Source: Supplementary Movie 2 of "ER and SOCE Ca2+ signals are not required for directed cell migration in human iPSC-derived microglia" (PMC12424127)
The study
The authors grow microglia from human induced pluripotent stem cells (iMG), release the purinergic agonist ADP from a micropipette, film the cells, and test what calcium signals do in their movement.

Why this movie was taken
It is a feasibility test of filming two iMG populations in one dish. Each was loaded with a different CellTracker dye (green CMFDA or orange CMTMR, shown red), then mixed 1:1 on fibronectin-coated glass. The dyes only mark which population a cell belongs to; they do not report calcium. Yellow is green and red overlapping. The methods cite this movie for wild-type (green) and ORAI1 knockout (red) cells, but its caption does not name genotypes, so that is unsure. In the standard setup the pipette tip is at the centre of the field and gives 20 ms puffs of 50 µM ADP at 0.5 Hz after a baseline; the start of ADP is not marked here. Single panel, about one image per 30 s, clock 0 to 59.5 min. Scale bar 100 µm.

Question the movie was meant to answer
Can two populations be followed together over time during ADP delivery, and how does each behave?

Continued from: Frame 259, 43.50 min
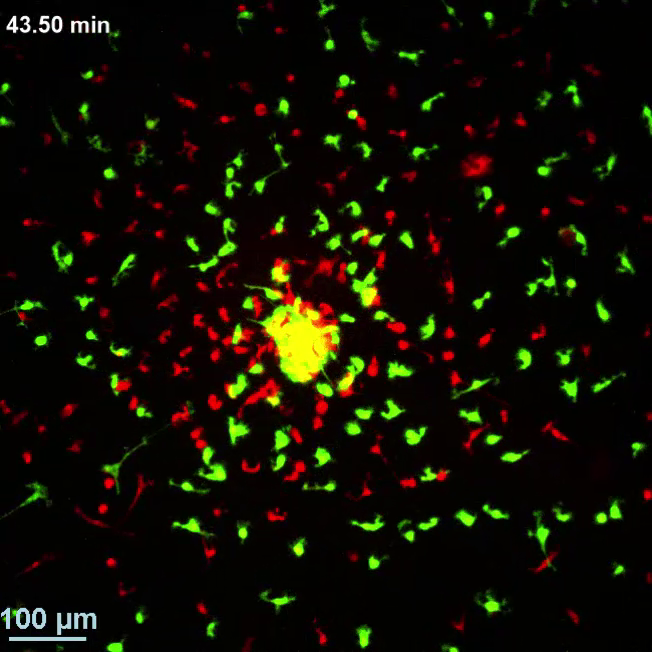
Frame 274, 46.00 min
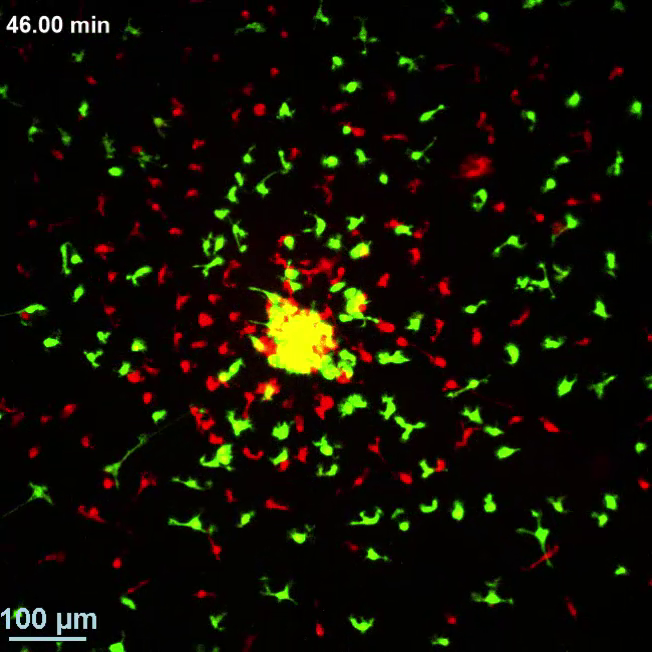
The microglia are still enlarging the ADP-associated aggregate, now mostly by packing cells onto its margin. The mixed pair that stretched alongside the core, with a nearby CMFDA cell, draws against its lower right edge within about a minute. These cells keep visible outlines, so attachment precedes any full incorporation, and my earlier reading that they were excluded was premature. On the left, a CMFDA cell and neighbouring CMTMR cells also close onto the rim, making it more ragged. Adhesion probably holds arrivals there while actomyosin tension packs them.

Smaller groups form before reaching the core: the mixed group at upper right rounds up and moves about 20–25 µm inward, while two CMFDA cells below join into one cluster and advance about 20–30 µm.

Cells on the left also gain up to 25–30 µm, near 11 µm/min, so a usable cue probably persists. The branched cells at lower left and right remain anchored, although the right one spreads its side processes. Neither population leads by eye.

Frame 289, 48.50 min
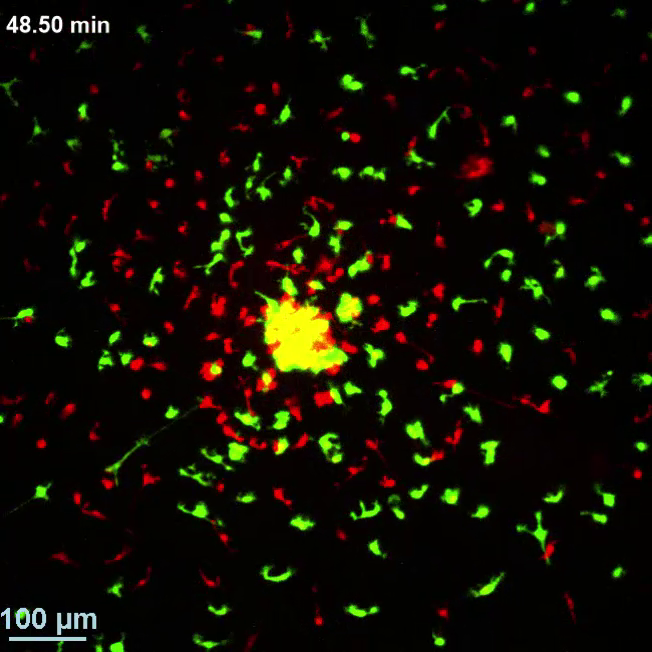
The microglia held at the aggregate's lower right edge are now being incorporated: their separate outlines blur within about a minute, and the CMFDA-rich lobe becomes largely dual-signal by the end. This supports attachment first and packing afterwards, probably through adhesion and actomyosin tension, with cells crowding or stacking. The left margin also smooths as short processes withdraw. The upper right mixed group becomes a tight, rounded ball and loses its sideways process, but stays just outside the core.

Below, the pair I described as one cluster separates, and one CMFDA cell comes against a CMTMR cell, so that joining was reversible. On the left, a CMFDA cell pulls away inward, leaving a dual-signal spot within CMTMR cells, where stacking or uptake remains possible.

Recruitment continues. Two CMFDA cells near the bottom margin advance roughly 15–20 µm in broad crescents with arms toward the core, perhaps competing leading protrusions. The branched cells at lower left and right remain anchored, and neither population leads by eye.

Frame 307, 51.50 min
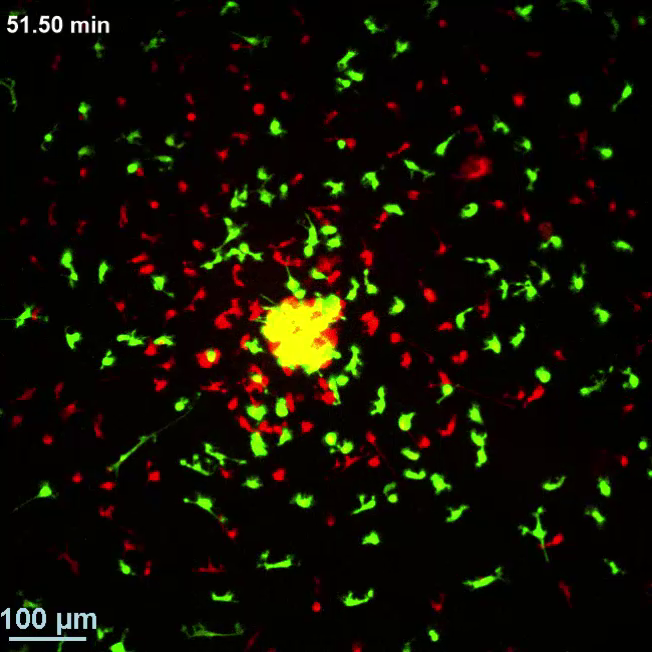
The microglia of the upper right ball have now joined the main aggregate as a preassembled mixed group. The ball moves about 25 µm inward, touches the core by about 49.5 min and within another minute becomes its upper right lobe. The core gains little width because its lower right lobe draws in, consistent with adhesion and actomyosin tension packing cells together. A CMFDA cell on that side moves about 25 µm inward and stretches along the margin, still distinct.

Contacts remain reversible among later arrivals: a spiky CMFDA group above and right of the core resolves into two separate bodies near its edge.

The dual-signal spot left of the core persists inside its CMTMR surround, and both shift roughly 15–20 µm together. That co-movement makes uptake more plausible than passing overlap, although tight stacking could do the same.

The crescent-shaped CMFDA cells near the bottom advance another 15–20 µm, so a usable cue probably persists. The lower-left branched cell is no longer simply anchored: its rear process shrinks away and its thick body begins to flow into the inward process, its bulk shifting about 10 µm. The lower-right branched cell stays put, and neither population leads by eye.

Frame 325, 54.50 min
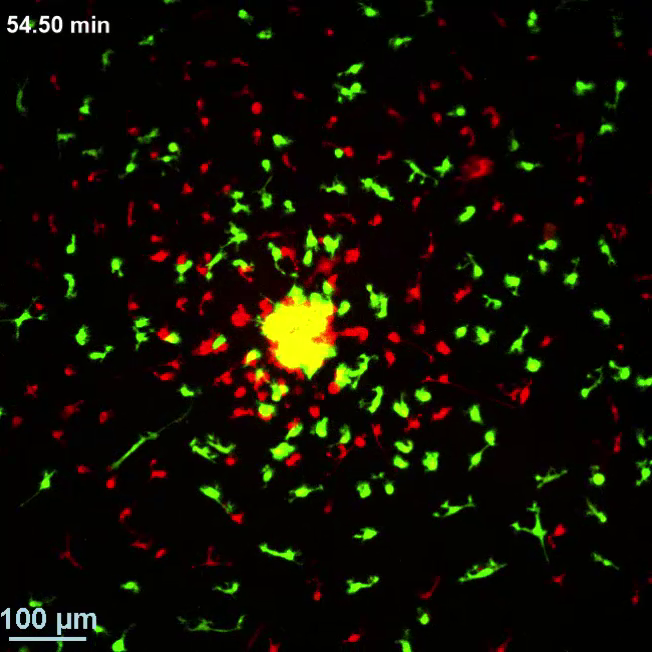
The microglia are filling in the main aggregate more than enlarging it: CMTMR-rich patches within the core become almost uniformly dual-signal while its width barely changes, consistent with stacking and compaction. CMFDA cells from above settle onto its upper edge. On the right, a CMTMR cell curls, then stretches inward and reaches the margin, probably extending an actin-driven front toward the ADP focus.

Attachment is not always lasting. The CMFDA cell stretched along the lower right margin backs off by about 15 µm, then bends inward and joins a mixed group beside the core. Above right, two other CMFDA cells bunch together.

Left of the core, the dual-signal spot shifts to the inward edge of its CMTMR surround and becomes mostly CMFDA signal. This weakens my uptake reading and favours stacked cells sliding apart.

The crescent-shaped CMFDA cells near the bottom still gain about 10–20 µm. The lower-left branched cell has lost its rear process and is now a thick rod, its bulk another 10 µm or so along the inward process, as myosin-driven emptying of the rear could produce. The lower-right one stays put, and neither population leads by eye.

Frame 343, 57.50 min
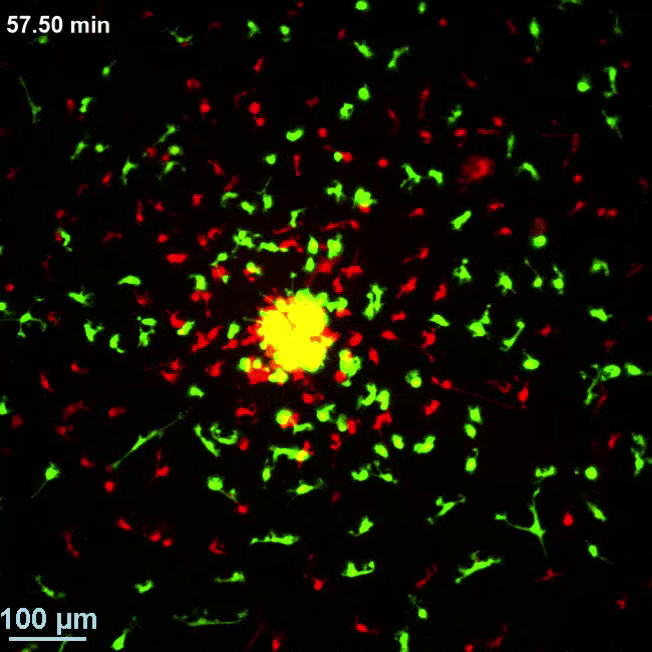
The microglia have reached a slow exchange at the ADP focus: the core grows only slightly while cells attach to its margin and others let go. A CMFDA cell above right joins the edge, and at lower left CMFDA and CMTMR cells pack into a mixed group against it, probably through adhesion and actomyosin tension. By contrast, the CMTMR cell that had reached the right margin rounds up and detaches, so touching the core does not commit a cell to it. The mixed group at lower right draws into a compact cluster but stays outside.

Left of the core, the CMFDA cell once seen as a dual-signal spot crawls about 20 µm inward, leaving its CMTMR surround by about 56 min. This strongly favours stacking over uptake.

Several CMFDA cells near the bottom still gain 15–20 µm, so the cue probably remains readable. The lower-left branched cell's body keeps flowing along its inward process, its bulk advancing roughly 10 µm and leaving a thin tail behind. The lower-right branched cell stays anchored but extends a side process. Both populations remain trackable outside the core, with no clear leader by eye.

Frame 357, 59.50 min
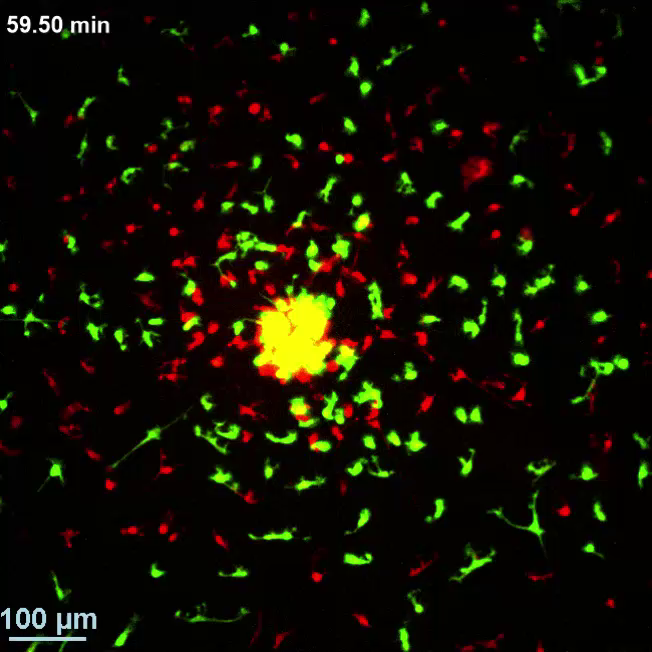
The microglia finish the hour still adding to the ADP-associated aggregate by docking and then packing. The mixed group held at its lower left edge is drawn in within about a minute, its CMFDA cells becoming a dual-signal lobe while CMTMR cells remain as a rim, probably through adhesion and actomyosin tension. The compact group at lower right still sits beside the core without merging.

Above the core, a CMFDA group splits: one rounded cell lags, while another overlaps a CMTMR cell and travels about 30 µm inward with it, near 15 µm/min. A mixed group below gains about 20 µm, and a CMFDA cell near the bottom about 25 µm. Most cells are slower, with a median near 4.6 µm/min, but directed crawling has not stopped.

The lower-left branched cell's body rounds up into a thick swelling another 10–15 µm coreward, trailing a thin tail. This completes a forward shift of about 60 µm in 11 min, so the long-anchored cell did relocate, along the process it had laid down first. Both populations remained trackable outside the core; inside, stacking hides individuals. Outside it, CMFDA and CMTMR cells are moving inward at the same average rate, about 3.3 and 3.2 µm/min, so no leader is evident; any ORAI1-dependent difference would still need confirmed genotypes.

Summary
Human stem cell-derived microglia probably crawl by actin-driven protrusion and myosin retraction, gripping fibronectin through integrins. In other work, ADP steers them mainly through P2Y12/P2Y13. At 0 min both dye populations are scattered, but within two minutes cells out to about 250 µm move inward. Those at 250–350 µm join by about 4 min, those near 400 µm by 5–7 min, and cells beyond 440 µm on the right only after 10 min, as a spreading ADP gradient would predict; cells above respond least at first. Mean inward speed doubles from about 2 to 4 µm/min by 26–31 min. Cells pile up near the centre by 14 min, form two knots by 17.5 min and a lobed aggregate by 31.5 min, which compacts by 34 min. It then grows by docking and packing: the left group joins near 41 min, the lower cluster at 42–43 min and the upper right ball near 50 min. Its dual-signal area roughly triples between 34 and 46 min, then grows by about another third. A typical cell advances at 3–5.5 µm/min; the 9–15 µm/min cells singled out are among the fastest. Adhesion, contraction and stacking probably shape the mass. Calcium was not imaged, so none of this movement can be assigned to a calcium signal.

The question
Yes outside the aggregate, no inside it. CMFDA and CMTMR cells remain distinguishable there for the whole hour and can be tracked. Over longer tracks starting 100–400 µm out (170 CMFDA, 191 CMTMR), they match in path speed (6.0 and 6.0 µm/min), inward speed (3.4 and 3.5 µm/min) and directness toward the focus (0.56 each). Similar net numbers of tracks enter the core region. An average difference in inward speed above roughly 0.4 µm/min is unlikely, although one dish cannot test genotype. Inside the core, overlap hides identities, so counts or tracks there are unreliable. ADP onset is unmarked, inward movement is present almost from the first images, and there is no ADP-free control, so the link to ADP rests on convergence from all sides. If these are wild-type and ORAI1-knockout cells, reaching the focus would not visibly need ORAI1; that needs confirmed genotypes and a dye swap. In the paper's companion calcium-reporter movie, a calcium rise appears out to about 300 µm within about a minute and has largely fallen by about 15 min, while that clump keeps growing.

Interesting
First, a long-anchored branched CMFDA cell at lower left sends its process first and its body later. From about 14 min it extends two inward processes, drops one near 35 min and lengthens the other beyond 120 µm by 41 min, while its body stays put. From about 48 min it withdraws its rear process and its body flows about 60 µm along the surviving one. I am fairly sure of the sequence; nuclear and actin labels, with myosin inhibition, would test its cause.

Second, mixed groups assemble, travel and join the core as units, while other contacts dissolve. Regulated adhesion or shared steering could explain this. The behaviour is clear but its cause is not; blocking integrins or varying cell density would help.

Third, cells do not just start late, they speed up: path speed within about 420 µm rises from about 3 to above 6 µm/min over the first half hour in both populations. Accumulating ADP could do this, as could warming of the dish or an attractant released by gathered cells, as neutrophil swarms do with leukotriene B4 (PMC7372224). The relay is a guess; stop the puffs, log temperature, or add P2Y12-deficient cells as bystanders.

